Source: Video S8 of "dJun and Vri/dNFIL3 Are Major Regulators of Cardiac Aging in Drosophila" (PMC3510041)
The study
The authors compare gene expression in young and ageing adult fly hearts, then change the activity of candidate genes only in the adult heart and film the beating heart in intact flies of different ages.

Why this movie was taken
It is an example recording of one 45-day-old male that overexpresses the transcription factor Vrille in the heart (w/Y; UAS-mitoGFP/UAS-vrille; Hand-GS/+). The heart-specific Hand-GeneSwitch driver is turned on by RU486 in the food (100 µg/ml in the matching figure) and also drives mitochondria-targeted GFP, so the grey-level signal is GFP fluorescence labelling the cardiac tube. The fly is anaesthetised with triethylamine, fixed by its wings and filmed through the cuticle with a fluorescence stereomicroscope. Single panel, 80 by 50 pixels, no printed clock or scale bar. The methods give 1000 frames per movie at 32 frames per second; the file plays at 10 frames per second. It has 1000 frames but only about 500 distinct ones, so the real interval between frames is unsure.

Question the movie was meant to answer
What are the rate, regularity and width of the heartbeat in an older fly with raised Vrille in the heart?

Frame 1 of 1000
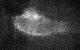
The fly's heart is a muscular tube under the dorsal abdominal cuticle, with walls made of paired cardiomyocytes. In other work on Drosophila, these cells fire their own calcium-driven contractions without needing nerve input. Each contraction narrows the lumen and pushes haemolymph along the tube. As the muscle relaxes, suspending alary muscles and elastic matrix help reopen it, and it refills through valved ostia. In other work, ageing fly hearts beat more slowly and less regularly [PMC4087024]. This recording tests how a 45-day-old heart beats when its cells are made to overexpress Vrille, a bZIP repressor best known from the circadian clock.

MitoGFP reports the mitochondria of Hand-expressing cells, so it marks the energy-hungry walls rather than the blood. Here the heart has one broad chamber, probably the conical chamber of the anterior abdomen, tapering into a narrower, dimmer tube. A thin bright rim marks one wall seen edge-on, and the greyer interior is probably the lumen seen through the wall above and below it. The brighter mass on the opposite side could be thicker, mitochondria-rich myocardium or adjacent pericardial cells, which also express Hand. The walls are still apart, so some lumen remains, but a single frame cannot tell whether the muscle is shortening, holding or relaxing; that needs a wider or narrower state for comparison.

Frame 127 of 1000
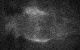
The heart is beating briskly. The chamber seen at frame 1 was part-way through a squeeze, tightest by about frame 3, and further contractions begin near frames 23, 35, 59, 79, 99 and 113. That makes seven in this stretch, 12 to 24 frames apart and about 19 on average, so the rhythm is already uneven. Around frame 85 the chamber is letting go of the beat that began near 79. The current state is diastole, with the walls roughly half again as far apart as at frame 1.

The mitoGFP signal fits this. When the cardiomyocytes shorten, their mitochondria probably crowd together and the wall thickens, brightening the chamber; as the lumen refills, the wall is stretched thin and the signal spreads and dims, although movement out of focus could add to this. The inner part of the bright mass moves outward with the chamber, so it is myocardium or tissue attached to it, while its dim outer edge shifts much less. The opposite wall moves too, as expected from circumferential muscle squeezing haemolymph out.

The aged, Vrille-overexpressing heart therefore contracts and reopens fully, and what varies between beats so far is mainly when the next one starts.

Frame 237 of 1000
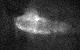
The heart is now strongly contracted, with the chamber a little over half as wide as at frame 127. Both walls have pulled inward, the blunt end of the chamber has drawn in, and the narrower tube has thinned too, so the cardiomyocytes are squeezing along the whole visible length, probably through spread of excitation between coupled cells.

This is the sixth full contraction since frame 127: squeezes begin near frames 133, 157, 173, 199, 213 and 235, and the chamber refills completely between them, as at 229. The intervals run from 14 to 26 frames, so long and short rests mix, yet each squeeze ends at nearly the same width. Partly narrowed shapes, such as the one near 171, are beats caught on the way in or out rather than weak beats. The timing varies while the strength does not, which points to the trigger of the beat more than to the contractile machinery.

MitoGFP brightens over the whole wall as the chamber narrows, supporting mitochondrial crowding in shortened muscle. A dim bump remains outside the wall as it moves in, so part of the bright mass is probably attached tissue, perhaps pericardial cells. The walls stay apart, suggesting that some haemolymph remains.

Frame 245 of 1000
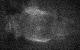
The heart relaxes and refills in one quick sweep: the cardiomyocytes release their squeeze, and the chamber goes from strongly contracted to about 1.7 times as wide, close to its width at frame 127. Most of that widening falls between frames 239 and 241, with slower filling afterwards. This fits fast recoil as calcium is cleared from the muscle and the stretched alary muscles and matrix pull the walls apart, drawing haemolymph in, probably through the ostia. The recoil slows as that tension is spent. The narrower tube widens with the mid-chamber, but the blunt end trails: its bright edge has made only a little over half of its outward travel at 241 and completes it by 243.

MitoGFP dims across the broad wall while one edge becomes a thin rim, as expected when mitochondria spread out in stretched muscle. This heart can still relax quickly and reopen fully, with the contracted width about 40% below the filled width. One relaxation says nothing about rhythm.

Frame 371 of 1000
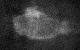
The heart keeps cycling between reproducible end states, and a seventh contraction is now starting. Since frame 245 full squeezes have begun near 249, 273, 297, 311, 327 and 357, each to about half the filled width, with refilling between them. Intervals range from about 14 to 30 frames, the longest holding a filled rest from about 331 to 357. MitoGFP brightens sharply at each full contraction and dims on refilling, again supporting mitochondrial crowding in shortened muscle.

The current partial state is informative. The blunt end is already drawn in almost as far as at full contraction, and the narrower tube is tight and bright, yet the mid-chamber is only modestly narrower than when filled. The same shape appears near 309, between a filled chamber at 307 and a full squeeze at 311, so it is a phase of contraction: the ends tighten first and the mid-chamber follows. Release looks different. Near 255 the narrower tube is already wide and dim while the blunt end is still partly drawn in. The heart therefore contracts from its visible ends toward the middle, perhaps because excitation arrives there first, or because early squeezing at the ends pushes haemolymph into the middle and delays its narrowing.

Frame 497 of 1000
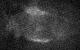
The heart is filled again after six more full contractions. It completes the squeeze that was starting at frame 371, then contracts near 405, 421, 447, 465 and 479, refilling to nearly the same wide shape each time. The repeatable shape suggests that the tension of the alary muscles and matrix sets a stable filling limit. MitoGFP is again spread thin over the broad wall, with one edge a sharp rim, as expected of stretched myocardium.

The intervals here run from about 14 to 32 frames. The longest holds a filled rest from about 379 to 405, and the chamber has now been at rest since about 483. Diastole is therefore uneven, while every beat that does fire is complete.

Around frame 477 the heart is in a mixed state: the blunt end has drawn in and the narrower tube has brightened, while the mid-chamber is still almost fully wide. It is filled at 475 and well contracted by 479, so this is again the start of a beat, with the ends tightening before the middle, as near 309 and 371. A local twitch that fails to spread is not needed to explain it.

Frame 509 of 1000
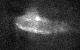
The heart leaves its filled rest state and contracts fully in a few frames, and its ends clearly lead. The chamber stays wide through frame 501. By 503 the blunt end has begun to draw in while the mid-chamber keeps its width. By 505 that end is nearly at its final position and the narrower tube has brightened, yet the mid-chamber is only about a fifth narrower. Its cardiomyocytes then squeeze it to about half the filled width by 507, with little change to 509, as if tension is being held.

The same order ran through the earlier beats, as near frames 309, 371 and 477, so leading ends are a fixed feature of this heart's contraction rather than a quirk of one beat. Excitation may start at the ends and converge; in other work, fly hearts have pacemaker regions at both ends. Early squeezing could also push haemolymph inward, delaying mid-chamber narrowing. MitoGFP brightens most during the final squeeze, as mitochondria crowd together.

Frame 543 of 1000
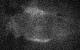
The heart delivers two full contractions close together, then rests longer. It is still squeezed at frame 509, refilled by 515 and contracted again by about 521, so this contraction follows the one completed near 507 by about 14 frames. Near 525 the chamber is still narrow but slightly wider and dimmer, the start of relaxation. It is wide by 529 and stays so through 543.

This filled period therefore lasts at least about 14 frames, longer than the one around 515, which again shows uneven diastole. Irregular pacemaker firing or slower electrical recovery could cause that, but Vrille's effect cannot be separated from age without controls.

Even the brief pause restores nearly full width, so elastic recoil and inflow are fast enough to preserve filling. MitoGFP again dims as the wall stretches.

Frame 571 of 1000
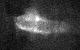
The heart completes one more full beat, rests filled, and is squeezed again now. It is wide at frame 543, contracted at 548, nearly reopened by 553, fully wide from 557 to 566, then contracted again by 571. These contractions are about 22 frames apart, and the preceding interval was about 26. Two similar intervals do not make the rhythm steady, because earlier ones ran from 12 to 32 frames, and the short interval of about 14 frames just before was within that usual range.

At 553 the mid-chamber has regained most of its width, but the blunt end is still well drawn in, so it refills later. This end therefore leads contraction yet lags in relaxation. The two phases remain distinguishable: when contraction begins the narrower tube is tight and bright, whereas during release it is already wide and dim. Longer activation or stiffer attachments at the blunt end could explain its lag.

Both squeezes reach a similar narrow width and mitoGFP brightens in each, so the cardiomyocytes keep shortening consistently.

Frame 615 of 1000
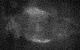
The heart beats fast and steadily for a short run: it is contracted at frames 571, 586 and 600 and refilled at 578, 593 and 608, so contractions come about 14 to 16 frames apart. Such short intervals have recurred among longer ones, as between 507 and 521, but here two follow in a row. The pacemaker can evidently trigger again soon after refilling, and the longer intervals reflect longer rests between otherwise similar beats. The longer ones are not simply twice the short ones, so dropped beats alone would not explain them.

The chamber still refills to nearly the same width between fast beats, and each contraction ends equally narrow, with mitoGFP bright and crowded. The short diastole therefore does not visibly limit filling or shortening. The heart stays filled from 608 to 615, when the next contraction would be about due; whether a longer rest is starting is still unclear.

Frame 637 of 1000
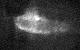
The heart keeps beating, but at a slower pace than in its fast run. The filled chamber at frame 615 was in a slightly longer rest rather than missing a beat, because it has contracted by 619, about 19 frames after the contraction at 600. The next squeeze comes at 637, in nearly the same shape as at 619, so this interval is about 18 frames.

Intervals so far range from about 12 to 32 frames with most values between represented, which fits gradual variation in pacemaker timing better than skipped beats, although skips could still contribute.

The cardiomyocytes hold their squeeze from 619 to 622, tightening slightly as mitoGFP fills in across the narrowed lumen. By 626 the chamber is almost fully reopened, and it widens only slightly more to 633. The rest phase varies more than contraction or recoil, which would place the irregularity mainly in when the next beat is triggered rather than in the muscle's strength.

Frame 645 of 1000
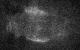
The heart relaxes and refills after the contraction at frame 637, and its regions release at different times. By 640 or 641 the mid-chamber has made nearly two-thirds of its widening. The wall on the sharp-rimmed side has already moved well outward where the chamber meets the narrower tube, while the blunt end has made only about a quarter of its outward travel. By 644 everything has reached close to the wide filled shape.

This supports the lag seen at 553: cardiomyocytes at the blunt end begin shortening first yet let go last, so they are probably activated for longer, or their attachments recoil more slowly. Block compression blurs the junction with the tube, so the exact front is uncertain.

MitoGFP dims as the lumen opens, with the wall stretched and its mitochondria spread out. Filling is complete within about seven frames even though it is staggered. Frames 644 and 645 look identical, probably a duplicated frame, so they say nothing about the length of this rest.

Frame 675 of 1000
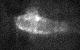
The heart alternates a long rest with a short one. After the contraction at frame 637, the chamber stays filled through 655 and is squeezed again by 660. It is wide at 665 and 670, then contracted at 675. The intervals are therefore about 22 and 16 frames, so the longer is roughly one and a half times the shorter. This falls within the earlier spread and again argues for variable pacemaker timing, perhaps from uneven recovery of the ion currents that trigger each beat, rather than dropped beats alone.

At 655, just before the squeeze, the blunt end has already begun to draw in while the mid-chamber is as wide as at any time in this rest. The walls had scarcely changed from 645 to 653, so the slight late widening is better explained by the ends starting to contract and pushing haemolymph into the middle than by continued slow filling. It produces no obvious change in the squeeze: both contractions end at a similar narrow width, with mitoGFP bright along the shortened walls. The cardiomyocytes still shorten consistently although the timing varies.

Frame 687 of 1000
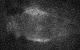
The heart holds its squeeze briefly, then lets go quickly. Its cardiomyocytes stay shortened from frame 675 to 677. The mid-chamber has made about two-thirds of its widening by 679 and nearly all of it by 681, then changes little through 687. This fits calcium being cleared from the muscle, followed by fast elastic recoil to the filling limit set by the alary muscles and matrix.

The blunt end lags again, with only about a quarter of its outward travel done at 679 and about two-thirds at 681. Staggered release therefore recurs from beat to beat.

The outer edge of the dim bump barely moves while the wall beneath it travels outward to meet it, and the compact mitoGFP spot there spreads into a strip as the muscle stretches. The outer part of the bright mass is probably more stationary neighbouring tissue, perhaps pericardial cells.

At 687 the next beat is not yet overdue.

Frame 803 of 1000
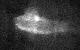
The heart is still cycling between the same two states, with full contractions beginning near frames 691, 723, 739, 753 and 781, and another now. The intervals are about 32, 16, 14, 28 and 20 frames, so this stretch holds one of the longest gaps in the recording so far, with the chamber filled from about 697 to 723, followed directly by two short cycles. The contracted outlines at 726 and 803 nearly match, so the cardiomyocytes show no visible weakening, and the long rest does not make the following squeeze obviously deeper.

At 745 the chamber has only just refilled, with the blunt end still partly drawn in. At 784 the heart is held in the squeeze that began near 781. It refills before contracting again by 803, so these are separate beats. Long diastole followed by quick beats suggests that pacemaker timing is unstable while each triggered contraction runs to completion.

The compact mitoGFP spot returns at the same place beneath the dim bump in each contraction, so it is probably a fixed part of the wall, perhaps a fold or a mitochondria-rich cell that compacts as the muscle shortens.

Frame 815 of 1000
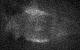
The heart lets go from the tube-side of the chamber toward the blunt end. Its cardiomyocytes hold the squeeze through frame 805. By 807 the wall near the narrower tube has begun moving outward and mitoGFP is fading there, while the blunt end has scarcely shifted. The fastest recoil follows: by 809 the mid-chamber has made most of its widening, but the blunt end only about a third of its travel. That end catches up by 811 to 813, and the chamber changes little after that.

This is the clearest sequence yet for the staggered release seen at 552, 640 and 679. It suggests that calcium clearance or elastic recoil runs later at the blunt end, perhaps because its cells stay activated longer. Haemolymph shifting inside the tube could also help push that end out last.

The filled chamber is again nearly twice the contracted width, so recoil shows no visible decline. At 815 the next beat is only just becoming due.

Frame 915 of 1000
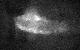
The heart is still beating at full strength: its cardiomyocytes again squeeze the chamber to about half the filled width by frame 915, and mitoGFP is bright along both shortened walls. The blunt end has drawn in and the compact spot beneath the dim bump has returned, so neither shortening nor the shape of the squeeze visibly fails late in the recording.

Five contractions begin in this stretch, near 827, 839, 857, 885 and 913. The intervals are about 26, 12, 18, 28 and 28 frames, so a 12-frame cycle, among the shortest of the recording, lies close to two of the longer ones. The chamber is filled at 848, 882 and 898, and nearly so at 832, but these moments belong to separate rests with beats between them. The pacemaker's timing therefore still wanders while stroke is preserved.

Around 865 the heart is letting go of a beat held from about 857 to 863. The narrower tube is already wide and dim and the mid-chamber nearly reopened, while the blunt end is still mostly drawn in. This is the same late release at the blunt end as at 809.

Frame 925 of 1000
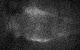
The heart holds its squeeze through frame 917, then recoils to its filled shape. Its cardiomyocytes release within about three frames: by 920 the mid-chamber has regained nearly all its width, and mitoGFP has faded from bright, crowded walls to a thin spread with one sharp rim. Calcium clearance and elastic recoil therefore remain fast late in the recording.

The blunt end lags again, with only about half of its outward travel done at 920 and the rest complete by 923, so its late release persists from beat to beat.

The compact mitoGFP spot rides outward with the wall and also shifts toward the narrower tube. It is still compact at 920, less so at 923, and only a diffuse strip by 925. This supports a mitochondria-rich cell or fold within the wall, and suggests that local stretching continues after the main filling, perhaps pulled by alary attachments. The next beat is not yet overdue.

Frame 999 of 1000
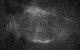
The heart keeps its full stroke to the end of the recording. Four more contractions begin near frames 929, 943, 971 and 985, at intervals of about 16, 14, 28 and 14. Its cardiomyocytes squeeze the chamber to about half its filled width near 973, with mitoGFP crowded along both walls, and by 999 it has refilled to its usual limit.

At 987 it is releasing the last of these beats: the wall near the narrower tube has moved outward and mitoGFP is fading there, while the blunt end remains drawn in, as at 807. The chamber had fully refilled from 977 to 981, so this is a separate beat from the one at 973. At 950 the blunt end is still partly drawn in while the mid-chamber is nearly full and the tube wide, the late release of the beat begun near 943.

Across the movie there are 50 contractions, 12 to 32 frames apart and 20 on average, with no trend in rate, stroke or recoil. At 32 frames per second of file that is about 1.6 beats per second, or 3.2 if each real frame was stored twice. Separating Vrille's effect from ageing needs matched controls.

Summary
The fly heart is a muscular tube whose cardiomyocytes squeeze haemolymph along. Elastic recoil, probably aided by alary muscles and matrix, then reopens it. MitoGFP marks the Hand-expressing heart wall: it brightens as the muscle shortens, probably because mitochondria crowd together, and spreads thin as the wall stretches.

The heart made 50 full contractions, cycling between a filled state (127, 497, 615, 999) and one squeezed to roughly half that width (237, 509, 803, 915, 973). In every beat after the first, which was already under way at frame 1, the blunt end, usually with the narrower tube, tightened before the mid-chamber (501 to 507; also 309, 371, 477, 657). On release the tube side opened early and the blunt end last in 48 of 50 beats (805 to 813; also 553, 641, 679, 865, 921). Contraction and recoil each took only a few frames, whereas filled rests varied widely. Stroke showed no decline.

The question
The movie answers this for one fly. Fifty beats in 1000 frames give a mean interval of 20 frames. At 32 file frames per second that is about 1.6 beats per second, or 3.2 if each real frame was stored twice. The slower figure is more likely: if saved the same way, the 10-day control and the 45-day vrille-knockdown fly would beat about 6 times per second on that clock, but about 12 on the other, while normal adult hearts run at about 4 to 6 [PMC6447591]. The rhythm is irregular: intervals run from 12 to 32 frames, with a standard deviation 28% of the mean, and filled rests reach 26 frames (697 to 723), with no longer arrest. The contracted chamber is about 50 to 60% of its filled width, depending on where it is measured; without a scale, absolute width is unknown. The unmanipulated 45-day control is also irregular and beats faster (roughly 70 to 115 contractions in the same number of frames, depending on how partial beats are counted). One fly of each kind cannot show Vrille's effect.

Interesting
1. The ends contract first and the blunt end releases last, so that end is engaged longest. Its cells may stay activated longer, or its attachments may recoil slowly. Just before the mid-chamber narrows it bulges slightly (655), as if the ends push haemolymph inward. I am confident of the order, unsure of the cause. Fast GCaMP imaging alongside wall tracking would separate electrical from mechanical delay.

2. Rest length varies while stroke stays constant, and a long interval tends to be followed by a short one (correlation between neighbours about -0.4). Filling before the next squeeze differs little between short and long intervals. This suggests unstable pacemaker timing around a steady mean rate, with preserved muscle and recoil. I am fairly sure of the pattern, not the mechanism. Intracellular voltage recording, with and without RU486 in young and old flies, would test it.

3. A compact mitoGFP spot beneath the dim bump reappears at the same place in all 50 squeezes and stretches into a strip on filling. It could be a mitochondria-rich cardiomyocyte, a fold or overlapping pericardial tissue. I am sure it recurs, unsure of its identity. Confocal imaging with muscle and pericardial markers would decide.

